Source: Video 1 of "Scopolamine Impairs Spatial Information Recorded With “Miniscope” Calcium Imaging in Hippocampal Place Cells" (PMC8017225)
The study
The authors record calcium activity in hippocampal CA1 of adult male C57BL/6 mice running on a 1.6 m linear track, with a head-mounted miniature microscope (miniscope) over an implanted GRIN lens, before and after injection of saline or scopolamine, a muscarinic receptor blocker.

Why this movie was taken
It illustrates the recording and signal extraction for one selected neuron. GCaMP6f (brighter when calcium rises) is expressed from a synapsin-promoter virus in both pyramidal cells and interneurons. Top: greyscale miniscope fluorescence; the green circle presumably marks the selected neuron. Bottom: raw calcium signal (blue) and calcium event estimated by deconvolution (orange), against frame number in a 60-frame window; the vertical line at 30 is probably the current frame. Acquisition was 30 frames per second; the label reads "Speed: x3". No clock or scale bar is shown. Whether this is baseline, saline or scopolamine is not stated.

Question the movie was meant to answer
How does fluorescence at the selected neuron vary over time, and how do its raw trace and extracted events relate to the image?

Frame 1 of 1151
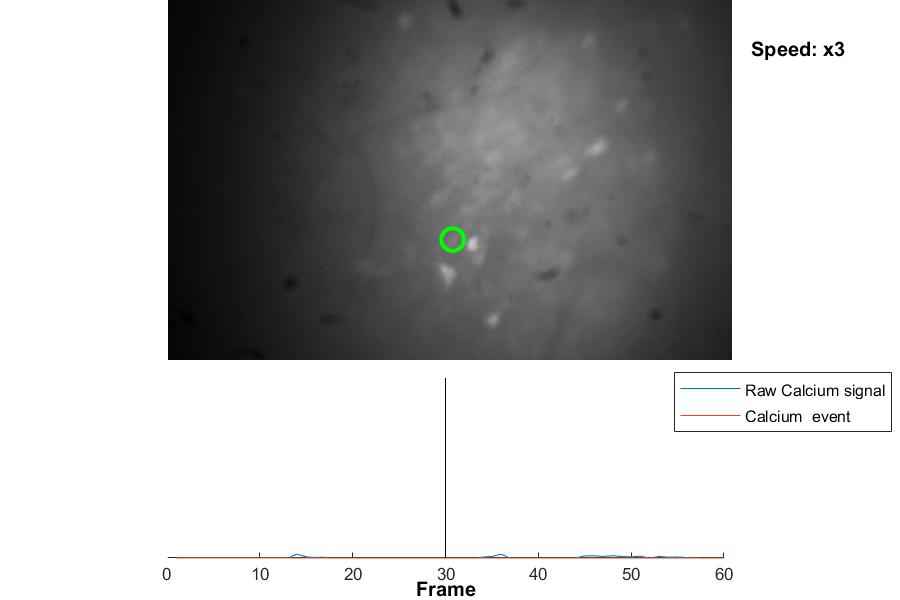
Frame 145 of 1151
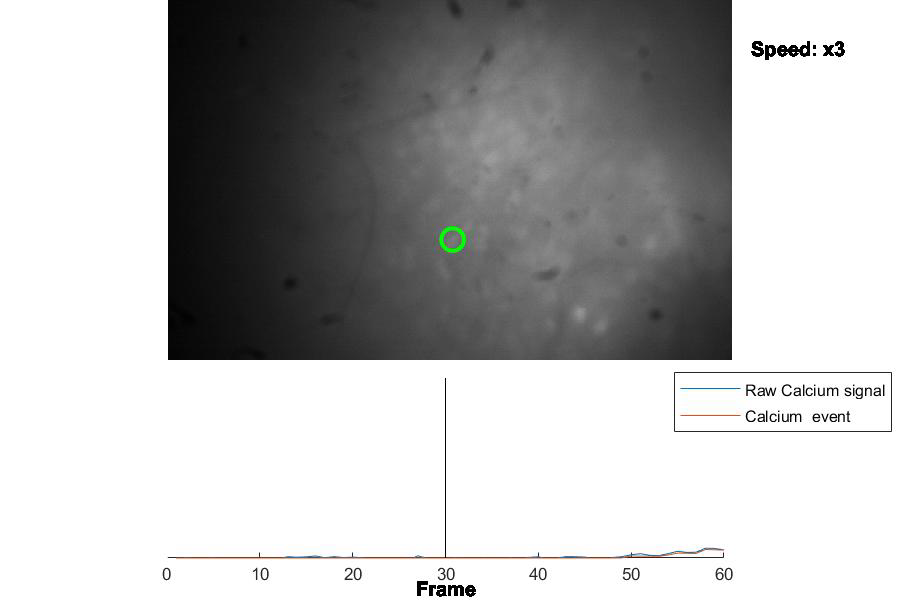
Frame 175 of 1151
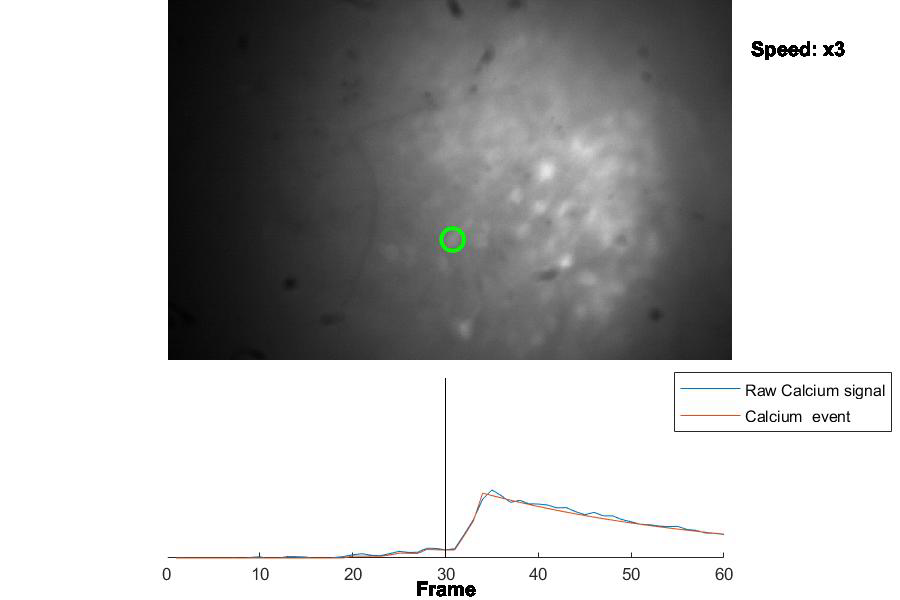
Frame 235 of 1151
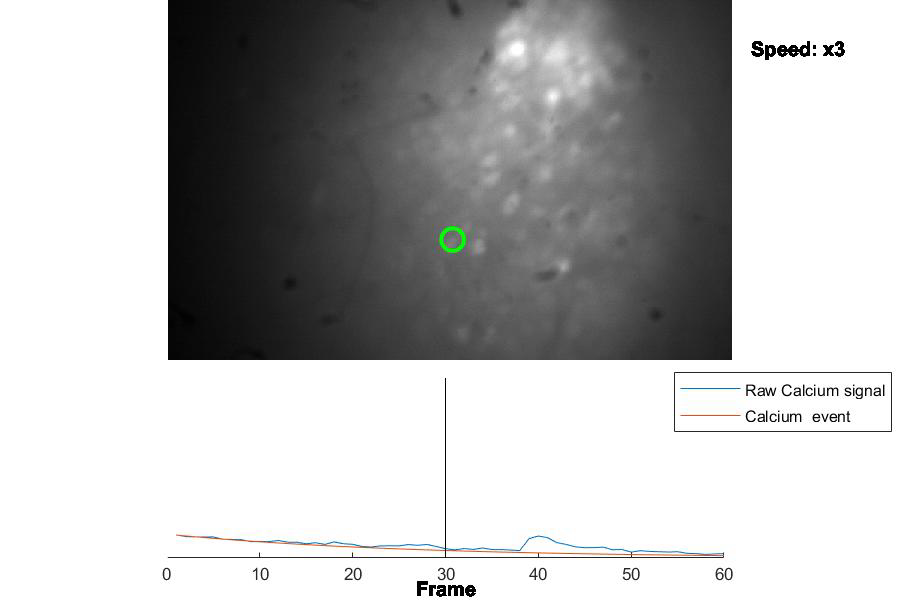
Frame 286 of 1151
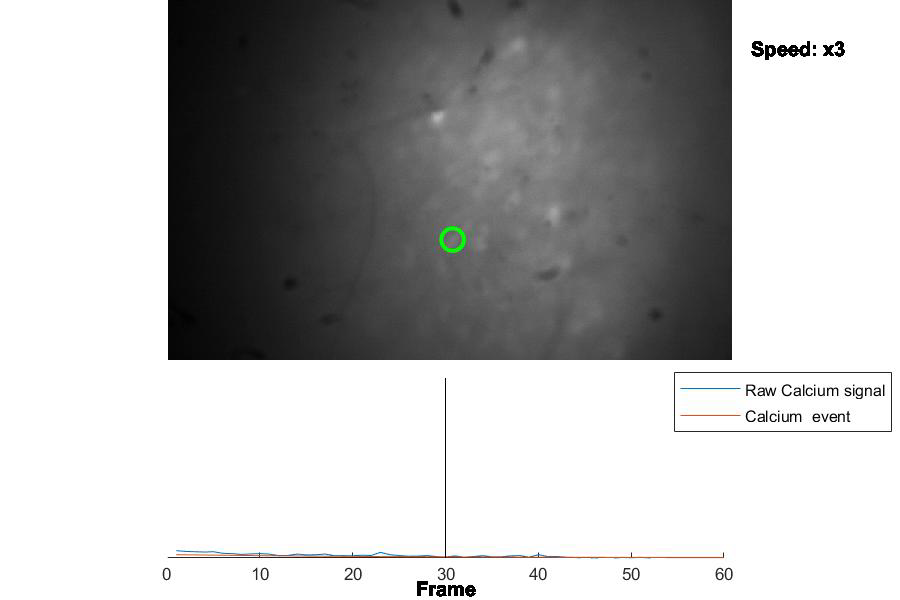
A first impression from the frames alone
The first front seems to climb the field twice: an outer diffuse lane, then an inner lane that starts low again. Seen: diffuse glow rises along the far edge from the lower corner, reaching the middle by about 117-145. In-focus cells then light at 165-175 in a patch that extends back down toward the lower edge, and the bright zone climbs again to the top by 225-235. A single plane front would not reach the upper outer edge and then restart low inside. Inference: the wave path may be curved or hairpin, there may be two linked fronts, or out-of-focus tissue may be recruited first with the focal cell layer igniting later, possibly at the lower patch. Waves reported after synapsin-driven GCaMP expression (PMC11265795) do not by themselves explain this ordering.

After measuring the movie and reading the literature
A calcium wave that turns, then climbs again
In this recording of mouse hippocampus, a slow calcium wave climbs the edge of the view, turns sideways into the middle and climbs again, and a few low inner cells light before the wave visibly reaches them.

A slow wave of calcium brightening crosses part of this field in frames 60-245. The first reader saw it climb twice: as haze along the far edge, then again from low down through in-focus cells. Both lanes are there. What fails in part is the clean "restart low".

After removing a global flicker I mapped when each point first brightened. Along the right edge onset climbs from frame 53 at the bottom to 143 about two thirds of the way up, where the glow fades without reaching the top. Columns further in light about 150-160 over a tall stretch, and 197 near the top.

My first explanation was a single straight, slanted front. It explains 89% of the variance in diffuse onset, but a direct test went against it: two lanes, each climbing separately, predict held-out onsets better for both haze (12.1 against 15.2 frames) and cells (20.1 against 21.7; 77 peaks). The reader was right that one plane is not enough.

The local directions show why. The front moves up in the outer lane, leftward through the lower and middle inner area, and up again above. The bright patch follows that path without a break and never goes back down. In the lower half of the inner columns only 4 of 10 climb, and 3 run downward. So most of the inner lane was filled from the side, by a front that turned.

A smaller part does start low. Three cells light at frames 119-135, 65-116 px from the main glow. Between them and the fading outer base lies a dark strip at or below 0.021 dF/F, and activity in the patch exceeds every quiet window. They are few, were picked from wave frames, and three other cells of the seven there light late. The next front, near frame 1061, starts close by with the outer lane almost dark, so the outer lane is no fixed first stage: the order is seen in 1 of 2 fronts.

Recruitment of out-of-focus tissue first is unlikely but untested in depth. The outer lane has footprints in Figure 1E and its own ordered cells. The cause is also untested.

The paper's text and ten figures do not report a wave. The nearest report opened is PMC11265795, with the same promoter and region and a similar speed if 1.2-1.3 um per pixel is assumed. I score this as another case of that kind, with an interesting but thin hint of cells lighting ahead.

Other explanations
1. Front plus a small second focus low inside (about 27%; it could coexist with the turn). For: cells at (385,321), (412,313), (433,327) reach half rise at frames 119, 129, 135, when 65-116 px from the main patch; there is a dark gap between; space-time linkage to the outer lane exists only at dF/F 0.03-0.04 or not at all, near noise; the second front starts nearby. Against: few cells, chosen from wave frames; patch dF/F of about 0.12-0.14 only modestly exceeds quiet 99th percentiles of 0.08-0.12; of 7 cells in the patch, 3 light late (151-171); (433,327) is also active at quiet times; most of the inner lane fills from the side.
2. Out-of-focus tissue first, focal layer later (about 5%). For: less soma-scale contrast per glow in the outer lane (0.050 against 0.086), soma half-rise lags diffuse by a median of 8 frames. Against: the inner top has the same ratio (0.053); 16 soma-scale peaks lie in the outer lane and light low to high there (rho -0.90 in both strips); Figure 1E has footprints to the right edge. Depth was not tested.
3. Hairpin or re-entry (about 2%): the centroid never returns low.
4. Shading, motion or display artefact (about 1%): per-pixel dF/F, no drift.

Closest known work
Nearest: PMC11265795 (passages opened), slow confined CA1 calcium microwaves after AAV-synapsin indicators, 200-300 um wide, 5-25 um/s. Same: promoter, region, moving plateau-like patch. Differs: two-photon; its table has no GCaMP6f in CA1; I saw no description of a turning path or of cells lighting ahead in the passages read, but did not view its videos. Here the bright patch moves 1.8-2.5 px/frame, about 18-25 px/s; with an assumed 1.2-1.3 um/px (no scale bar) that is about 22-33 um/s, at or just above that range.
PMC4770289 (passages opened): miniscope CA1 waves after kainic acid, about 1 cm/min (167 um/s). Same: spreading one-photon wave. Differs: drug-induced, several times faster.
PMC7393358 (passages opened): mouse cortical spreading depression that changes direction within the window without re-entry. Same: turning path. Differs: cortex, induced, blood-flow signal.
PMC10809036 (search opening only): tracking of seizure wavefronts and terminal spreading waves.
Left as new: only the path of this one front and the few early low cells.

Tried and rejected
The single tilted plane, my first reading, was rejected as the full account by cross-validation and by the low inner columns. Raw dF/F latency had false steps near frame 145 from flicker and was redone. Region limits in a check included white page, so its low-region values are void. A gradient script failed part way and was rerun. Soma onsets give an upward inner slope of 15-25 frames per 100 px, no-pioneer fit 13-17, while the diffuse map in the low inner area gives 4-6: the two disagree, and half-rise times are biased late in cells that keep brightening. The low-patch cell count (4 active, quiet maximum 2) is biased by cell choice; the pixel count in a check replaces it.

